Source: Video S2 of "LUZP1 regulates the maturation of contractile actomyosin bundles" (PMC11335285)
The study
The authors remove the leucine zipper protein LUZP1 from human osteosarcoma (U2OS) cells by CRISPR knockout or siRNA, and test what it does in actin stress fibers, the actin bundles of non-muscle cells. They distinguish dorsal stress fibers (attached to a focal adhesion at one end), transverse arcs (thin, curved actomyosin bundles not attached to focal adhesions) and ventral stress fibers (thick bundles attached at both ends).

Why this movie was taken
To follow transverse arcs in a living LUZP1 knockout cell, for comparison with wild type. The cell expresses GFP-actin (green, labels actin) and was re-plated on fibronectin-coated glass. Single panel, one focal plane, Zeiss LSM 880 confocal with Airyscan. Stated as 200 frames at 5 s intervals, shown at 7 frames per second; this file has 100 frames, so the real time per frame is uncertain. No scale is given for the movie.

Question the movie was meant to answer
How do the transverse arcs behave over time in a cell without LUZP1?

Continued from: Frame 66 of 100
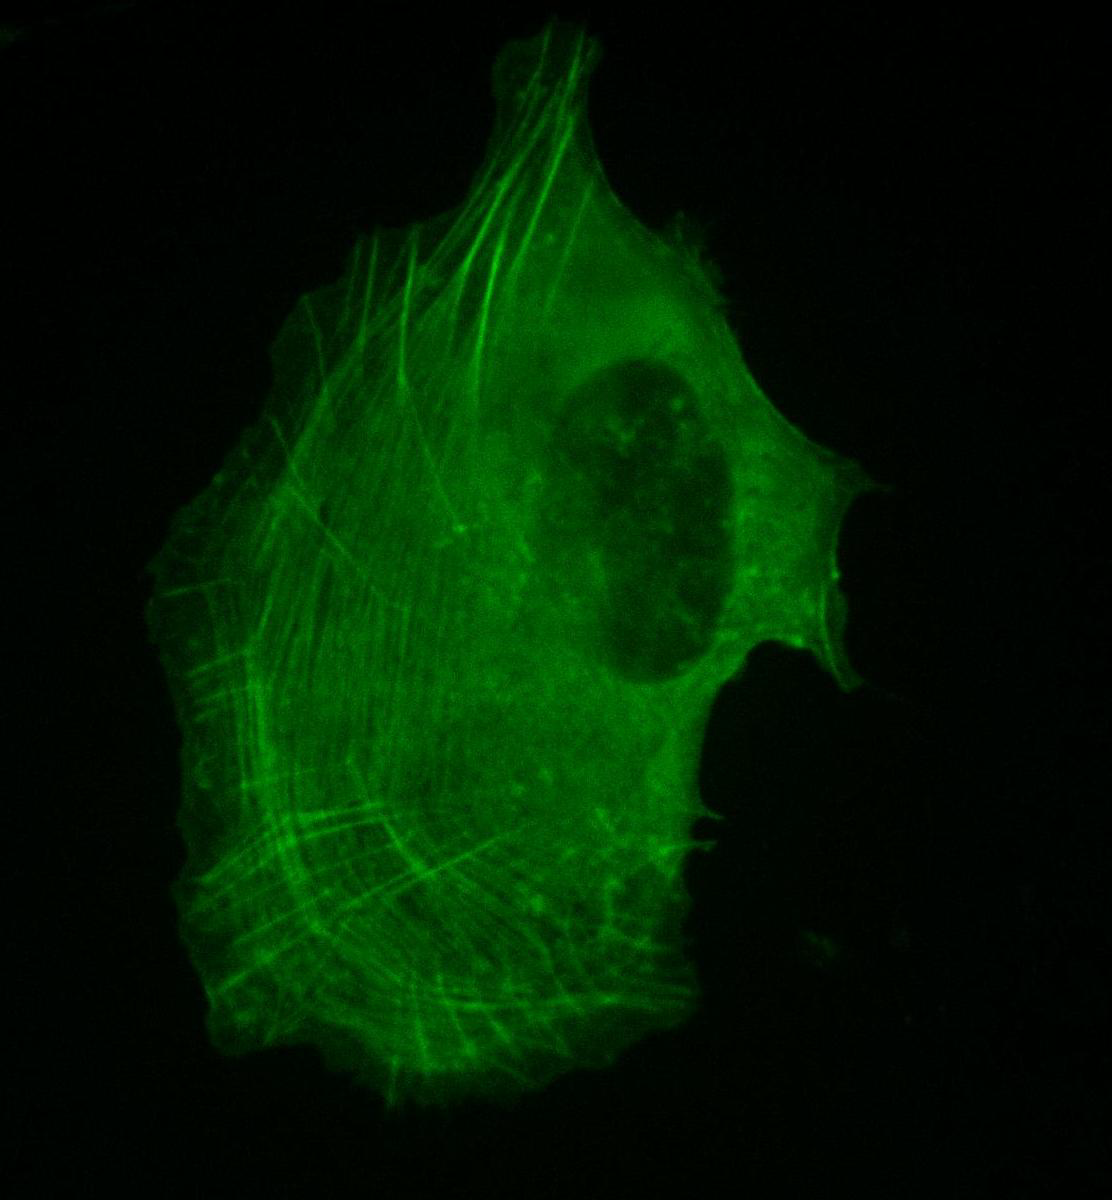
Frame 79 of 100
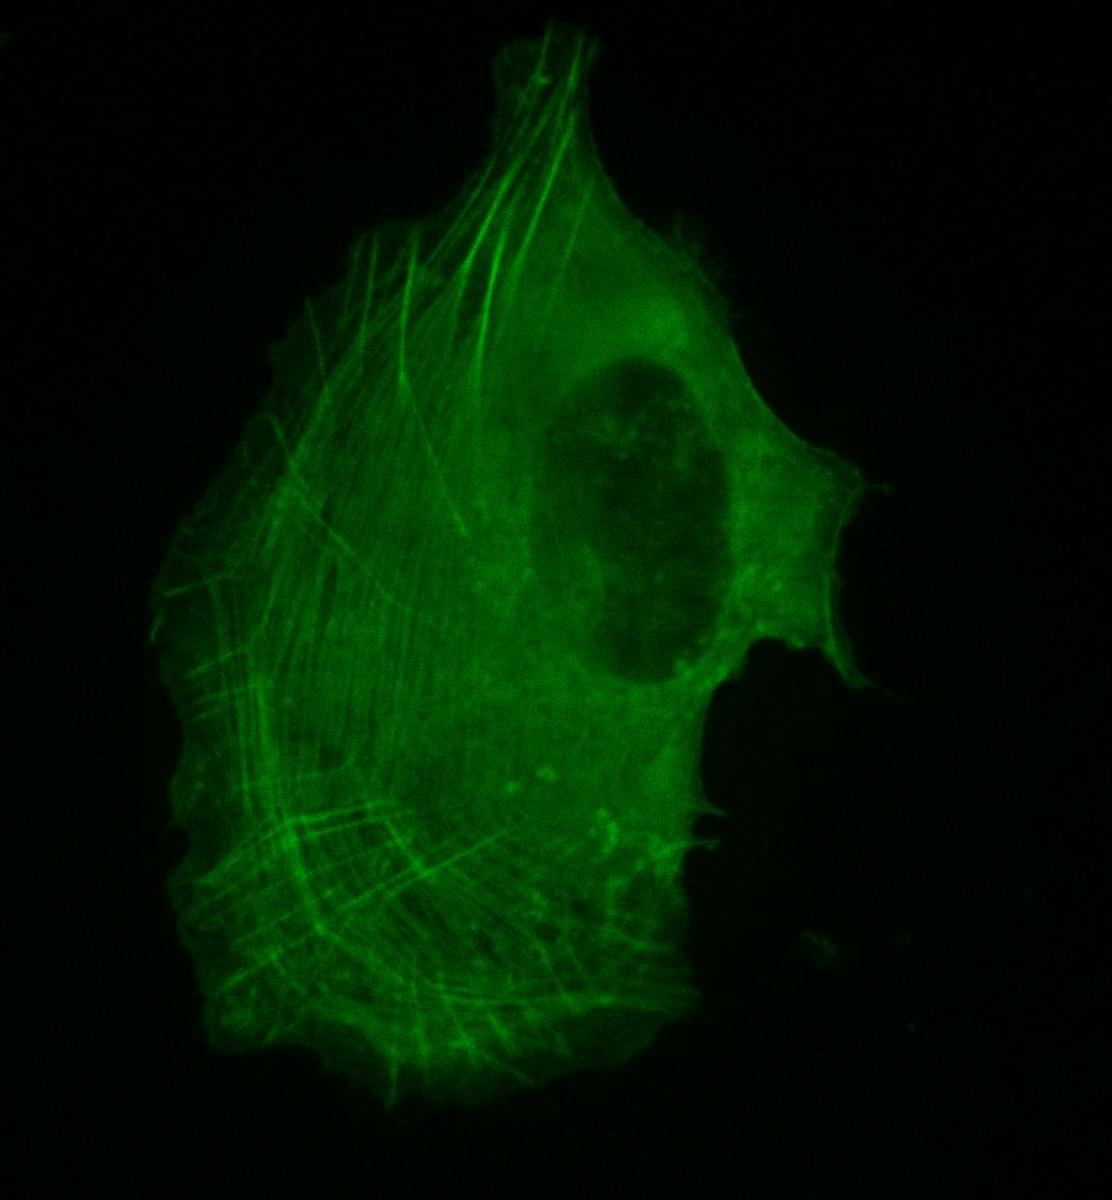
The cell completes a local arc fusion while the fine arcs farther in stay separate. Below the main dorsal crossing, the two strands that had been converging become one narrower, continuous bundle running to the next crossing. The gradual approach supports lateral merging, probably driven by myosin II, which is unlabelled here. If this is the knockout, losing LUZP1 does not abolish fusion, but the fine arcs still show none clearly. The new arcs in the outer lamella grow clearer and also move inward. The crossings advance slowly while the dorsal tips stay nearly fixed.

In contrast, the outer arc's upper limb, above the short dorsal fibers, becomes thin and faint. The same arc is therefore strengthening in one stretch and weakening in another, perhaps because the limb is losing actin or its tension is shifting to other strands.

The lamella beside the short dorsal fibers pushes out one small bulge next to a retreating notch, undoing its smooth outline. The margin beside the upper outer arcs withdraws, leaving an actin-rich rim.

The punctum at the thin dorsal fiber's inner end weakens only slightly. Other puncta brighten below the nucleus and near the opposite margin, perhaps as actin patches or actin-coated vesicles.

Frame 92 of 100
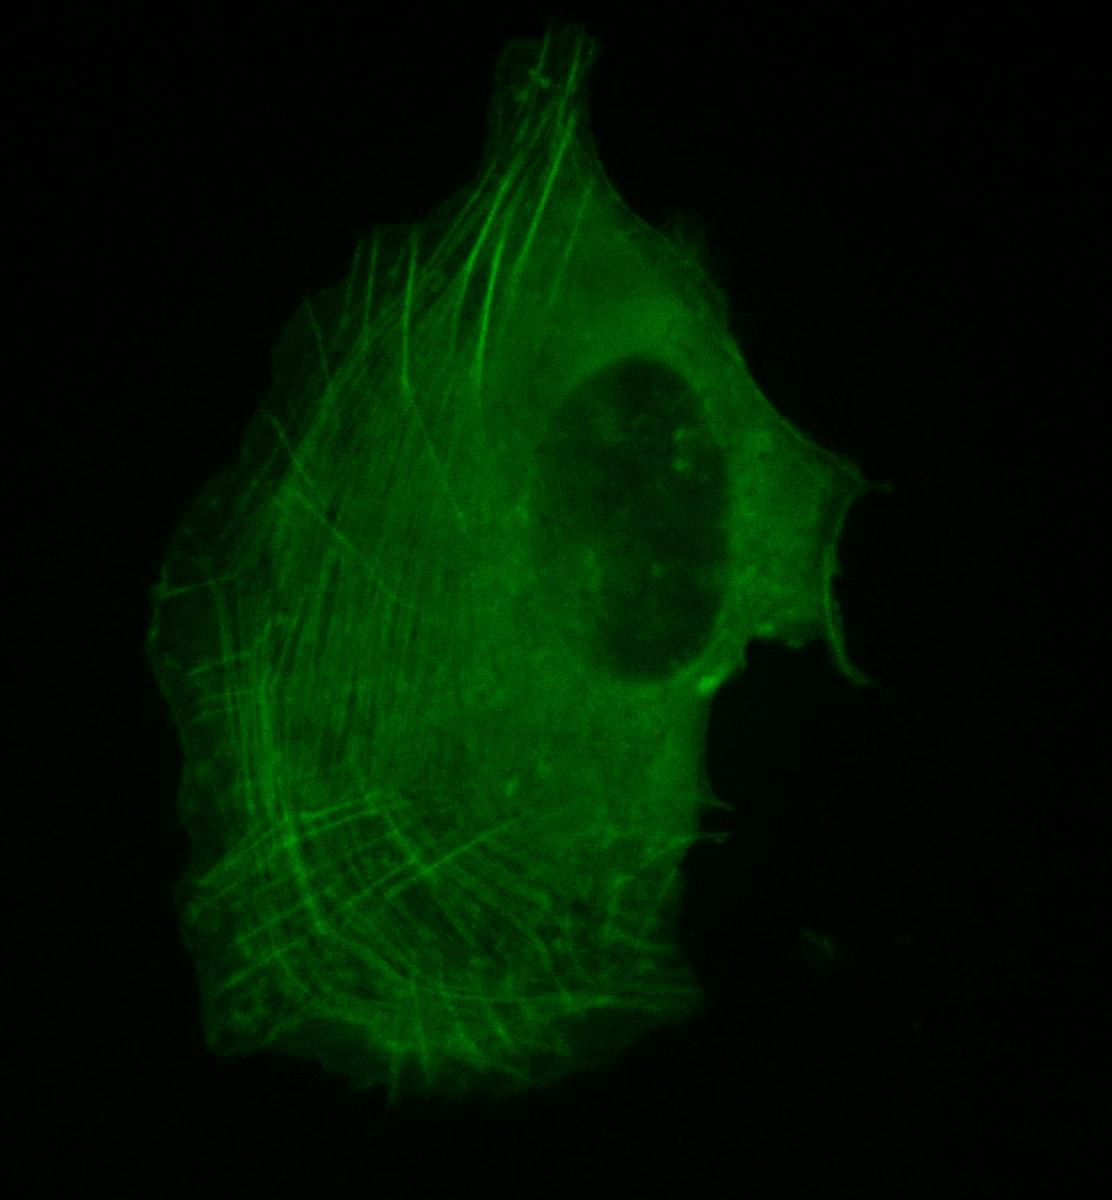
The outer arc loses one of its limbs. The stretch above the short dorsal fibers, already thin, gives way partway through the interval, leaving a dark gap above and a crooked, hooked stub at the dorsal fiber's inner end. Over only a few frames a straight strand becomes bent, as expected when a tensed bundle parts and recoils, though gradual thinning came first and disassembly may have weakened it. Such breaks are rare in control U2OS cells and much commoner when the stress-fiber protein calponin-3 is missing (PMC6281606), but a single event cannot be assigned to LUZP1 loss.

Below the break, the fused lower segment persists without clearly thickening, and the outer and inner arcs keep their bends at the dorsal crossings, so the rest of the network still holds. New arcs in front of the outer arc remain separate strands. Among the fine arcs, dark gaps sharpen without fusion.

A thin sheet bulges beyond the outer arcs and gains a bright actin rim, probably renewed branched assembly. Beside the short dorsal fibers the margin straightens as the earlier bulge withdraws. The nuclear-side corner loses a little ground. Puncta below the nucleus and near the opposite margin mostly fade while others brighten over and beside the nucleus, supporting rapid turnover or movement through focus.

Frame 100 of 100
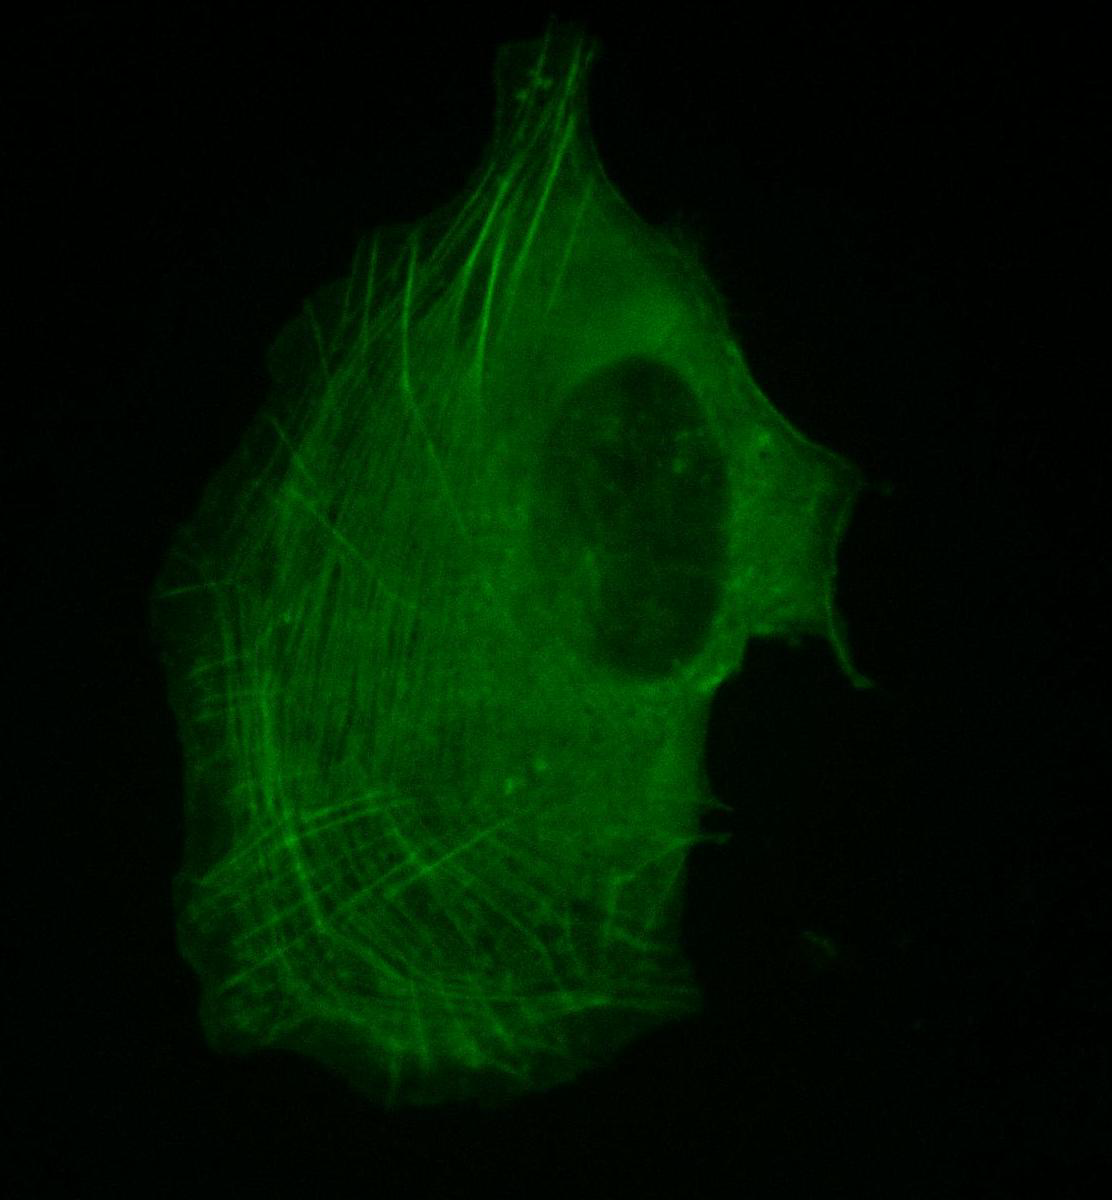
The cell ends the recording with parts of its lamella advancing again around a slowly flowing arc network. The lower lamella pushes out modestly after its long retreat, and the lower corner rounds off, probably through branched assembly. Beside the short dorsal fibers the last notch fills and the margin straightens, while the actin-rich rim of the recent bulge beyond the outer arcs fades and its edge recedes. The stub left by the broken upper limb persists as a short hook capped by a punctum, and the limb does not re-form.

The outer arc keeps its fused lower segment and its bends at the dorsal crossings. New arcs run outside it, and the fine arcs remain separate.

At 5–10 s per frame the movie spans about 8–17 minutes. Over that time the outer arc has moved inward by roughly a tenth of a nuclear width and the outer fine arcs slightly more, while the dorsal tips have stayed nearly fixed. With a nucleus about 15 µm across, that is 0.1–0.2 µm per minute, somewhat below the 0.25–0.3 µm per minute of dorsal-fiber elongation in other U2OS cells (PMC4714978, PMC7877910), but scale and timing are uncertain. If this is the knockout, slow flow and weak fusion fit reduced contractility, and firm anchoring could contribute.

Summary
This U2OS cell couples a fast-remodelling edge to slowly flowing arcs. Dorsal fibers, which other work shows are anchored at focal adhesions, cross transverse arcs that myosin II normally pulls inward. At the start, one thick kinked outer arc bordered many fine arcs. By frame 27 (about 2–4 min at 5–10 s per frame) the upper lamella had advanced, the lower lamella had retracted, and a round gap had opened in the lamella; it closed by about frame 49.

From about frame 53 (4–9 min) thin new arcs strengthened in front of the outer arc. By frame 79 (7–13 min) two strands below the main dorsal crossing had fused into one bundle. Around frames 86–88 the outer arc's upper limb parted, leaving a hooked stub that lasted to frame 100 (8–17 min).

Throughout, the outer arc and its kinks crept inward by roughly a tenth of a nuclear width while dorsal tips stayed nearly fixed, so the dorsal segments between them lengthened.

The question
Partly. If this is the knockout, arcs still form, flow inward with their dorsal crossings, and can fuse locally (frames 53–79), but the fine arcs stay separate. With a nucleus about 15 µm across, flow is 0.1–0.2 µm/min, against 0.25–0.3 µm/min for dorsal-fiber elongation in other U2OS cells (PMC4714978, PMC7877910). In the companion movie, probably the wild type, a few thick bundles dominate, and arcs travel roughly twice as far per frame relative to cell size. That supports weaker bundling and perhaps slower flow without LUZP1. It is one cell each, with unknown scale and timing, different display contrast, and identities resting on file order.

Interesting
1. The outer arc gains in one stretch and fails in another (frames 53, 79, 88). Fusion below the dorsal crossing is fairly sure; rupture under tension, rather than disassembly alone, is a guess. Breakage rises without calponin-3 (PMC6281606). Counting breaks in wild-type, knockout and rescued cells, with laser cutting to test tension, would decide.

2. New arcs appear in front of the outer arc (frames 53, 66 and 100). Those near the edge are probably newly assembled; the strand closest to the arc could have split from it. Photoactivated actin marks with a myosin II reporter would separate these.

3. A long bundle becomes clearer across the lower lamella as a strand moves inward and neighbouring strands join (frames 27 to 79). Retraction may gather edge actin into it. I am moderately sure of the joining. Arp2/3 or myosin II inhibition would test the cause.

